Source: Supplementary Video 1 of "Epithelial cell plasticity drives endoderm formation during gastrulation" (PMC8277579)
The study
The authors use knock-in reporter mouse embryos and mouse embryonic stem cells, with immunostaining and single-cell RNA sequencing, to ask how the endoderm and mesoderm germ layers arise from the epiblast, an epithelium, and what part epithelial-to-mesenchymal transition plays in each.

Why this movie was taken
To follow cells live in a late-streak-stage mouse embryo carrying two reporters, with no other treatment stated. FVF is a Foxa2–Venus fusion (green); SCF is a Sox17–mCherry fusion (red); overlap looks yellow. Foxa2 and Sox17 are transcription factors; the authors use both to mark endoderm cells. Brightness reports how much fusion protein a cell contains. Single panel, 40 frames, merged channels; stills from live imaging of this stage in the paper are single confocal z-planes. The embryo does not sit in the same place in the first and last frames; the paper does not say why. Frame interval and total time are not given, and no clock or scale bar is visible in the frames supplied.

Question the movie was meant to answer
Do the reporter levels, shapes and positions of individual cells change over time, and if so, where and how?

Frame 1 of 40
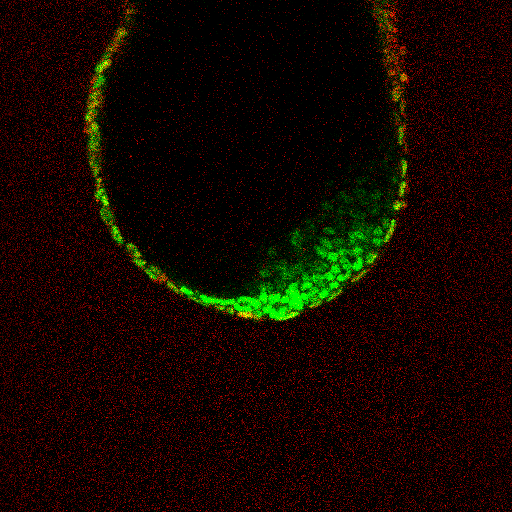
The mouse embryo at late-streak stage is a cup: an outer endoderm layer wraps the epiblast, with mesoderm spreading between them. Epiblast cells near the anterior streak switch on Foxa2; from other work, some leave the epithelium, gain Sox17 and intercalate into the outer layer as definitive endoderm, dispersing the older visceral endoderm, while others form node and axial mesoderm. The movie asks whether single cells change reporter level, shape and position along this route, which bears on whether endoderm needs a full epithelial-to-mesenchymal transition.

Now, the outer layer is a thin, flattened sheet carrying both fusions, with Sox17 relatively stronger toward the proximal flanks. These reporters alone cannot separate visceral from definitive endoderm. Inside it, on one side of the distal cup, a multilayered population holds abundant Foxa2 but little detectable Sox17. Its Foxa2 falls off inward and proximally, as expected if epiblast cells raise Foxa2 as they approach the streak's anterior end. This side is therefore probably posterior. From the distal tip, a thin Foxa2-high strip runs beneath the outer layer toward the opposite, presumably anterior, side, probably axial mesendoderm. A few double-positive cells at the tip's outer surface could be newly inserted endoderm, but one frame cannot show their origin. The dark interior holds reporter-negative epiblast, mesoderm and cavity, indistinguishable here.

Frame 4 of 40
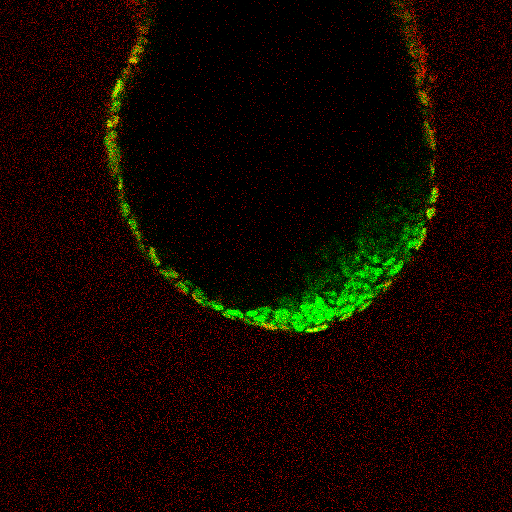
The Foxa2-high population keeps its overall organisation: its cells remain crowded against the outer layer near the distal tip, and Foxa2 still fades inward and proximally. Sox17 stays largely undetectable in them, so nothing yet shows these cells switching on the second endoderm factor. At the tip's outer surface, the flattened double-positive cell and its Sox17-richer neighbours can be followed throughout and keep roughly the same spacing, which argues against rapid insertion or dispersal there. Much of the apparent displacement is whole-embryo drift.

The clearest local change is in the presumed axial mesendoderm strip. Continuous at first, it now resolves into a near-single file of separate Foxa2-high cells. They may be spreading apart as they advance anteriorly, but a small shift in focal plane could give the same appearance. Likewise, the blurrier, dimmer nuclei on the population's inner edge cannot be read as Foxa2 loss. The persistent gradient fits gradual Foxa2 build-up, without proving it in individual cells.

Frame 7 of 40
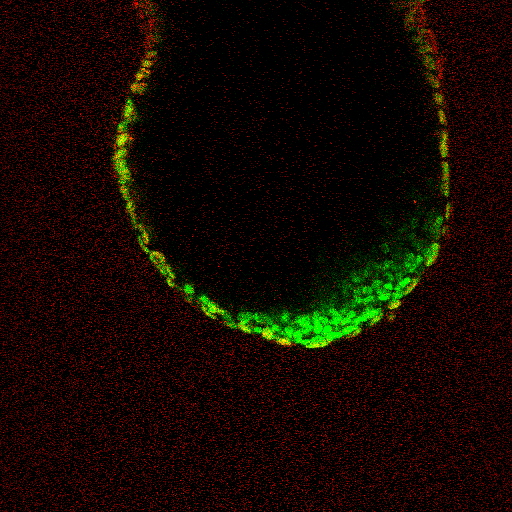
The Foxa2-high population remains a packed mass against the outer layer, but its cells near the distal tip now lie in a broader, flatter array, several elongated parallel to the surface. Probably they are rearranging and spreading along the overlying endoderm; a change in optical section as the embryo drifts could contribute. The inward and proximal Foxa2 gradient persists, with individual low-Foxa2 nuclei still visible at its edge, so no cell can be said to have gained Foxa2.

On the tip's anterior flank, outer cells now appear thicker and contain more evident Foxa2 alongside Sox17, while the deeper Foxa2-high cells still lack clear Sox17. That could reflect insertion or rising Foxa2, but I see no deep cell cross into the sheet. The flattened double-positive tip cell stays in place. The single-file strip seen earlier has become clusters and gaps, making my suggestion of anterior spreading less secure. Posteriorly, a small reporter-positive body sits just outside the sheet, perhaps an extruded cell or a fragment.

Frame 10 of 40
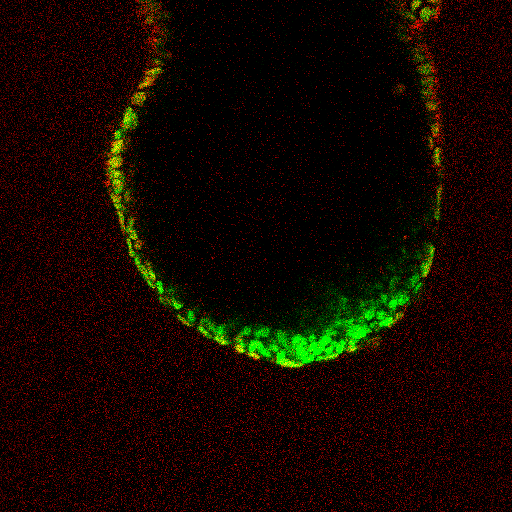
The presumed axial mesendoderm and the endoderm now read as two apposed tiers on the anterior flank of the tip: rounder, Foxa2-high cells with little Sox17 lie beneath flat, double-positive outer cells. The outer-cell thickening I noted there earlier was therefore probably partly an inner cell overlapping an outer one, rather than rising Foxa2 or insertion. The inner tier again looks more continuous, but its gaps have come and gone from frame to frame, so optical section remains as likely as migration.

The core population stays multilayered, still with little detectable Sox17, and its inward Foxa2 gradient persists. The flattened tip cell persists with the same neighbours, which suggests slow turnover there, but it no longer keeps its place. It and the core beneath it have begun to shift anteriorly around the cup, by nearly the tip cell's own length, so endoderm and deeper cells are moving together.

Posteriorly, the small reporter-positive body moved clear of the sheet as a compact, double-positive particle, and only a faint smudge remains near there now. That strengthens the idea of a shed endoderm cell or fragment, although its death was not seen and the fading may be movement out of the plane.

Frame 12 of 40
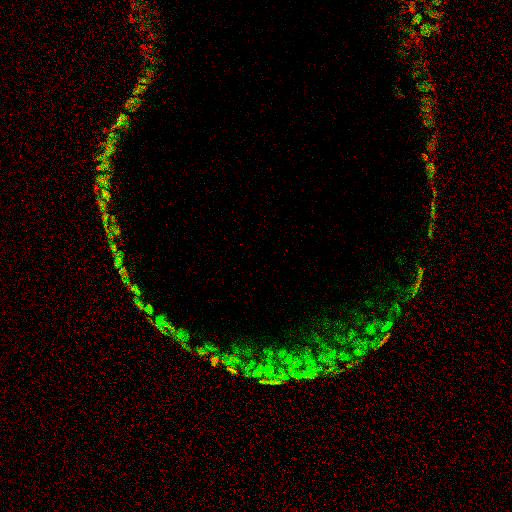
One outer-layer cell on the anterior flank of the tip has shifted its reporter balance toward Sox17: over three successive frames it goes from clearly double-positive to compact and Sox17-dominated, while its flattened neighbour changes less. It may be gaining Sox17 or losing Foxa2 as endoderm matures, or rounding before division or shedding. Moving off an underlying Foxa2-high cell in the optical section could mimic the same shift, so whether this compact state lasts is the test.

Farther anteriorly, Foxa2-high cells in the inner tier look rounder and stand apart beneath the thin double-positive endoderm, so the two tiers remain distinct and I see no crossing. In the core, dim nuclei along the inner posterior edge now resolve individually, strengthening the view that the Foxa2 gradient reflects differing levels among cells, not just blur. The deeper cells still show little Sox17. The flat tip cell persists, and the posterior smudge is gone.

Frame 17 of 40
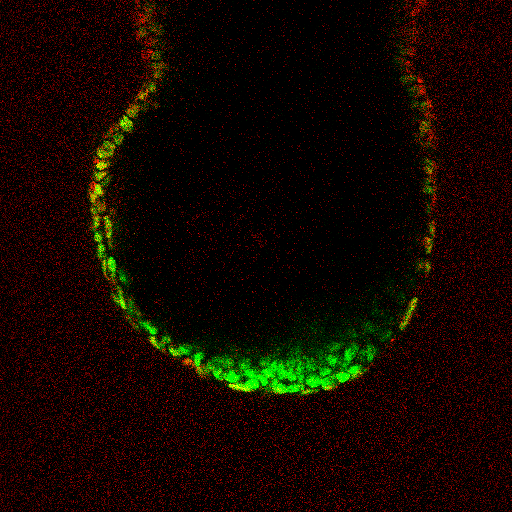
The distal tissues are shifting as a unit toward the anterior side. The flat tip cell, the Sox17-dominated cell ahead of it and the spindle-shaped double-positive cell on the posterior flank all travel the same way around the cup, nearly keeping their spacing, and the Foxa2-high core moves with them. The constriction at the cup's anterior proximal end turns much less than these cells do, so rolling of the whole embryo does not readily explain the shift. Collective movement of the endoderm with the tissue beneath it, or bending of the distal cup, fits better.

The Sox17-dominated cell remains in the outer sheet and neither divides nor leaves, which weakens rounding for division or shedding and favours a lasting reporter difference; its Foxa2 signal falls further while its Sox17 stays about level. Just posterior to the tip cell, flattened Foxa2-high cells with some Sox17 now line the core's surface. They are candidates for insertion, though I cannot trace their entry.

Higher on the anterior flank, some inner-tier cells carry Sox17 too, so my Foxa2-high, Sox17-low description does not hold along its whole length. The doubling is clearest partway through the interval, so oblique section may contribute.

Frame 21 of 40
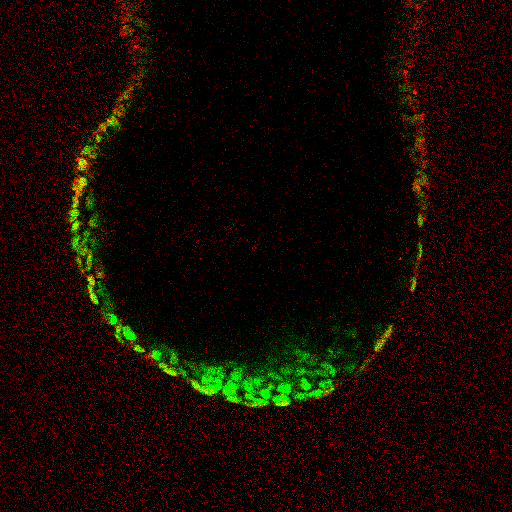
The distal endoderm and Foxa2-high core keep moving together toward the anterior side, but the cup does not roll as one rigid body. The flat tip cell and posterior spindle-shaped cell advance in step, while the anterior proximal sheet mostly follows the embryo's overall drift. The gap between the spindle cell and its proximal neighbour widens, mainly midway through. Collective sliding of the distal tissue is the simplest reading; bending or a changing section could contribute.

Midway up the anterior flank, cells with modest Foxa2 and occasional Sox17 build into a deeper inner layer over successive frames. They could be mesendoderm arriving or crowding ahead of the distal tissue, but tilt could reveal them too. I see none enter the outer sheet.

The Sox17-dominated cell thins to a streak and is briefly faint near the end, but it stays on a smooth path between the same outer neighbours. Its Sox17 signal remains well above its Foxa2 signal throughout, so the reporter difference persists even as the section through the cell shrinks. The core cells, now individually clearer, still show little Sox17.

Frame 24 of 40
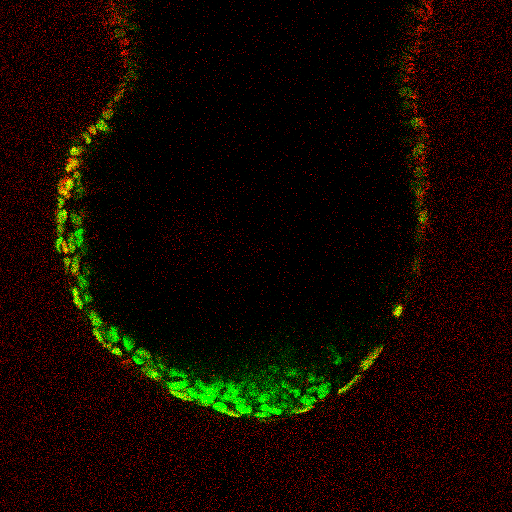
The Foxa2-high core is lengthening along the endoderm toward the anterior side. Its leading edge and the flat tip cell advance steadily, further than the anterior wall shifts, while its trailing edge hardly moves. Cell rearrangement could spread the core this way, though the cup's section is also broadening, so growth or a changing plane may contribute. Core cells still show little Sox17.

Midway up the anterior flank, a Sox17-rich cell that was not evident at the start now lies wedged between the two tiers and persists across several frames. It is a candidate for Sox17 gain or insertion, but its arrival from another plane is equally possible.

The Sox17-dominated cell, a thin streak, stays in the outer sheet ahead of the tip cell with its bias intact, further support for a lasting reporter difference.

Posteriorly, the spindle cell's proximal neighbour follows it distally, so their gap no longer widens. A compact, bright double-positive nucleus now sits at that neighbour's position, perhaps from rounding for division or death, or another cell entering the plane.

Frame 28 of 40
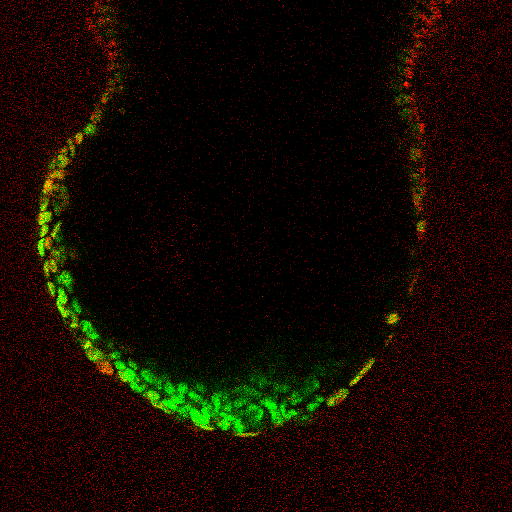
The Foxa2-high core is extending its leading edge beneath the outer sheet instead of moving with it. Two outer landmarks, the Sox17-dominated cell and the flat double-positive cell over the core's former front, keep nearly the same spacing. The thinner inner tier between them fills with several layers of Foxa2-high, Sox17-low cells, mainly midway through the interval. Deep cells probably crawl or rearrange anteriorly along the endoderm, although a section through thicker tissue could also reveal them, and the cup still broadens.

The Sox17-dominated cell, a thin streak until late, abruptly appears plump and brighter. Its Sox17 bias persists, strengthening the case for a lasting difference, but so sudden a change suggests rounding or a section through its nucleus more than new synthesis.

Posteriorly, one spindle cell likewise becomes oval. The compact nucleus dims but stays single, giving no support for division or death. Midway up the anterior flank, a Sox17-rich cell remains wedged between tiers, without visibly entering the outer sheet.

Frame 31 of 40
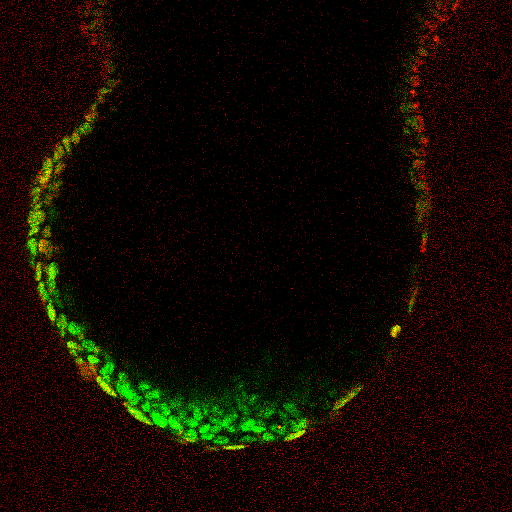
The core and the overlying outer cells now shift anteriorly together, whereas earlier mainly the core's leading edge gained ground. The tip cell, the flat double-positive cells in front of it and the Sox17-dominated cell nearly keep their spacing, and this time the core's trailing edge follows. Sliding of the distal tissue could produce this, but the cup is still broadening, so bending or a changing section remains possible.

Flat double-positive outer cells now stand out from the rounder Foxa2-high, Sox17-low cells beneath. One appears at the core's posterior surface and persists, but its entry is untraced. Midway up the anterior flank, the Sox17-rich cell sits clearly in the inner tier and has not joined the sheet.

The Sox17-dominated cell fades to a broad, diffuse shape while keeping its bias, so its earlier brightening was probably sectioning. Posteriorly, the spindle cell pulls away from the compact nucleus, which dims, then turns smaller and brighter. Condensation before division or death is possible, but neither is seen.

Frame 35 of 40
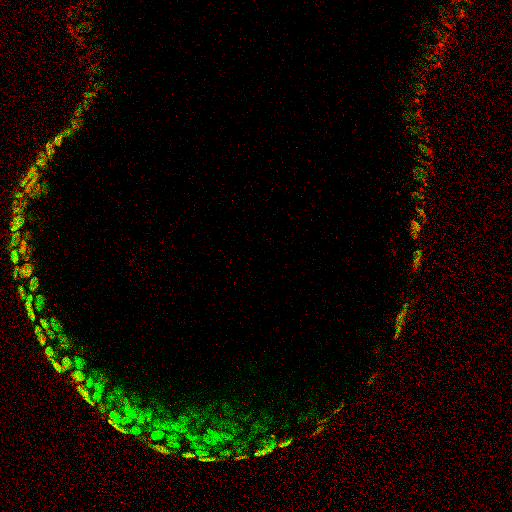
The deep Foxa2-high cells are now clearly moving anteriorly beneath the outer sheet. One of them starts just under the front of a flat double-positive cell and slides past both it and the Sox17-dominated position, gaining between one and two nuclear widths on the flat cell while staying rounded and Sox17-low. The outer cells meanwhile move only slowly. This is the most direct sign so far that inner cells migrate along the endoderm rather than being carried with it; a change in section would not readily give so steady a path.

The distal endoderm looks a more complete covering over the core, with flat cells carrying both Foxa2 and Sox17 in a near-continuous row where earlier they lay farther apart. Core cells could be flattening and inserting as they gain Sox17, but none can be followed through that transition, and a changed section could reveal neighbours already there.

The formerly Sox17-dominated cell sharpens, then its position is occupied by a cell with clear Foxa2 too; overlap or a different cell could explain this. Midway up the anterior flank, two Sox17-rich cells now sit in the inner tier, still outside the sheet. Posteriorly, the compact nucleus fades progressively without visible division, consistent with dying or leaving the plane.

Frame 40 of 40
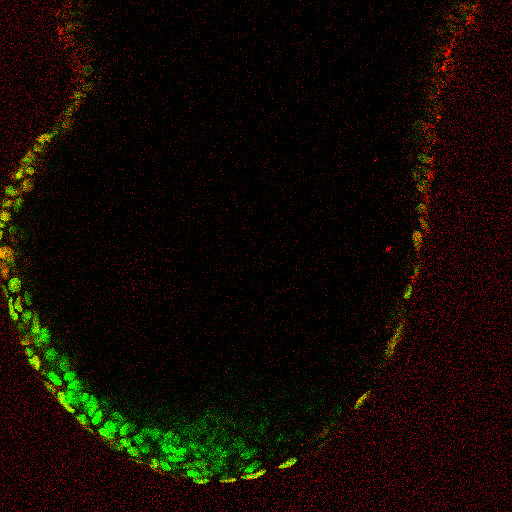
The Foxa2-high cells continue to spread anteriorly beneath the outer sheet. A flat double-positive cell over the front moves mostly with the anterior wall, while the inner tier ahead of it gradually fills with rounder Foxa2-high cells. The central core looks dimmer and less crowded, as if cells are redistributing into a longer band, probably by crawling or rearranging along the endoderm. Continued broadening of the cup means a changing section could contribute.

Most of these deep cells still lack clear Sox17. The covering row thins and dims in places, so the more complete endoderm I described earlier was not sustained. A Sox17-dominated outer cell briefly reappears at the front, on the path of the one followed before, so the Foxa2-positive cell seen there last was probably overlapping it. The anterior Sox17-rich cells travel with the wall to the field's edge, leaving their insertion unresolved. Posteriorly, the compact nucleus briefly sharpens and disappears, while a neighbour brightens and others fade; such fluctuation favours sectioning over death.

Across the movie, positions and shapes change clearly, but I can trace no cell through Sox17 gain and entry into the sheet.

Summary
In the late-streak mouse embryo, Foxa2-high cells collect inside the distal cup, beneath a thin outer layer carrying both Foxa2 and Sox17. In other work, the organizer region moves distally as the streak extends, and axial mesoderm and definitive endoderm pass through it (PMC7618925). No time interval is given, so times are frame numbers.

At frame 1 the Foxa2-high cells form a multilayered mass, probably posterior-distal, with Foxa2 fading inward and a thin strip extending anteriorly. By frame 10 that strip reads as an inner tier of Foxa2-high, Sox17-low cells beneath flat double-positive cells. From about frame 7 to frame 24 the distal outer sheet and the core shift anteriorly together, at about 2 degrees of the cup's curve per frame, more than the anterior proximal end turns. After frame 24 the sheet slows to about 1 degree per frame while anterior inner cells continue at about 2. By frame 40 the inner cells form a long anterior band, while posterior outer cells are flat and widely spaced. The cup's fitted radius also grows by roughly 30% over the movie, so growth, flattening or a changing section alters positions too.

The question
The movie answers partly. Positions change most clearly: both layers move anteriorly, then inner cells outrun the sheet. One Foxa2-high, Sox17-low cell can be seen sliding beneath and past two outer cells (frames 31–35). Shapes differ consistently by place, with rounder inner cells and flat outer ones. Individual outer cells also seemed to round or thin (frames 24–28), but sectioning could explain this. Reporter levels differ sharply between layers. One outer cell appears Sox17-dominated from frame 11 to 33, along a smooth path, with a Sox17-to-Foxa2 signal ratio two or more times that of its sheet. It is ambiguous at frames 34–36 and a similar cell returns at 37, so a lasting difference is likely, though its onset could be a change of section. I traced no cell gaining Sox17 and entering the sheet, so the movie cannot settle the EMT question.

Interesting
1. Anterior inner cells move faster than the endoderm above them (frames 24–40), while in the distal core the two layers nearly match. Probably the front cells crawl along the endoderm, as axial mesendoderm would; fairly confident of the difference in speed, less of the cause. Three-dimensional tracking with a membrane reporter, looking for directed protrusions, would test it.

2. The Foxa2-low zone seen posteriorly at frame 1 loses most of its area by about frame 24, while a similar zone grows on the inner face of the distal tip. The gradient seems to travel with the core rather than disappear; steady brightness in the Foxa2-high cells argues against simple bleaching, but sectioning could contribute. Whether posterior recruitment is ending could be tested by labelling epiblast cells photoconvertibly at successive stages.

3. Sox17-rich cells appear in the anterior inner tier (frames 13–15, fading by 17, then 22–40) without visibly joining the sheet. Some cells may switch on Sox17 before inserting, or oblique sectioning may place outer cells inside; low confidence. A visceral-endoderm lineage label, then staining for basement membrane and E-cadherin, would show their layer, origin and epithelial state.

4. Posterior-distal outer cells become long and separated, whereas anterior outer cells stay closer together (frames 21–40). The sheet may be stretched, or reporter-negative cells may fill the gaps. Laser cuts to measure tension would distinguish these.

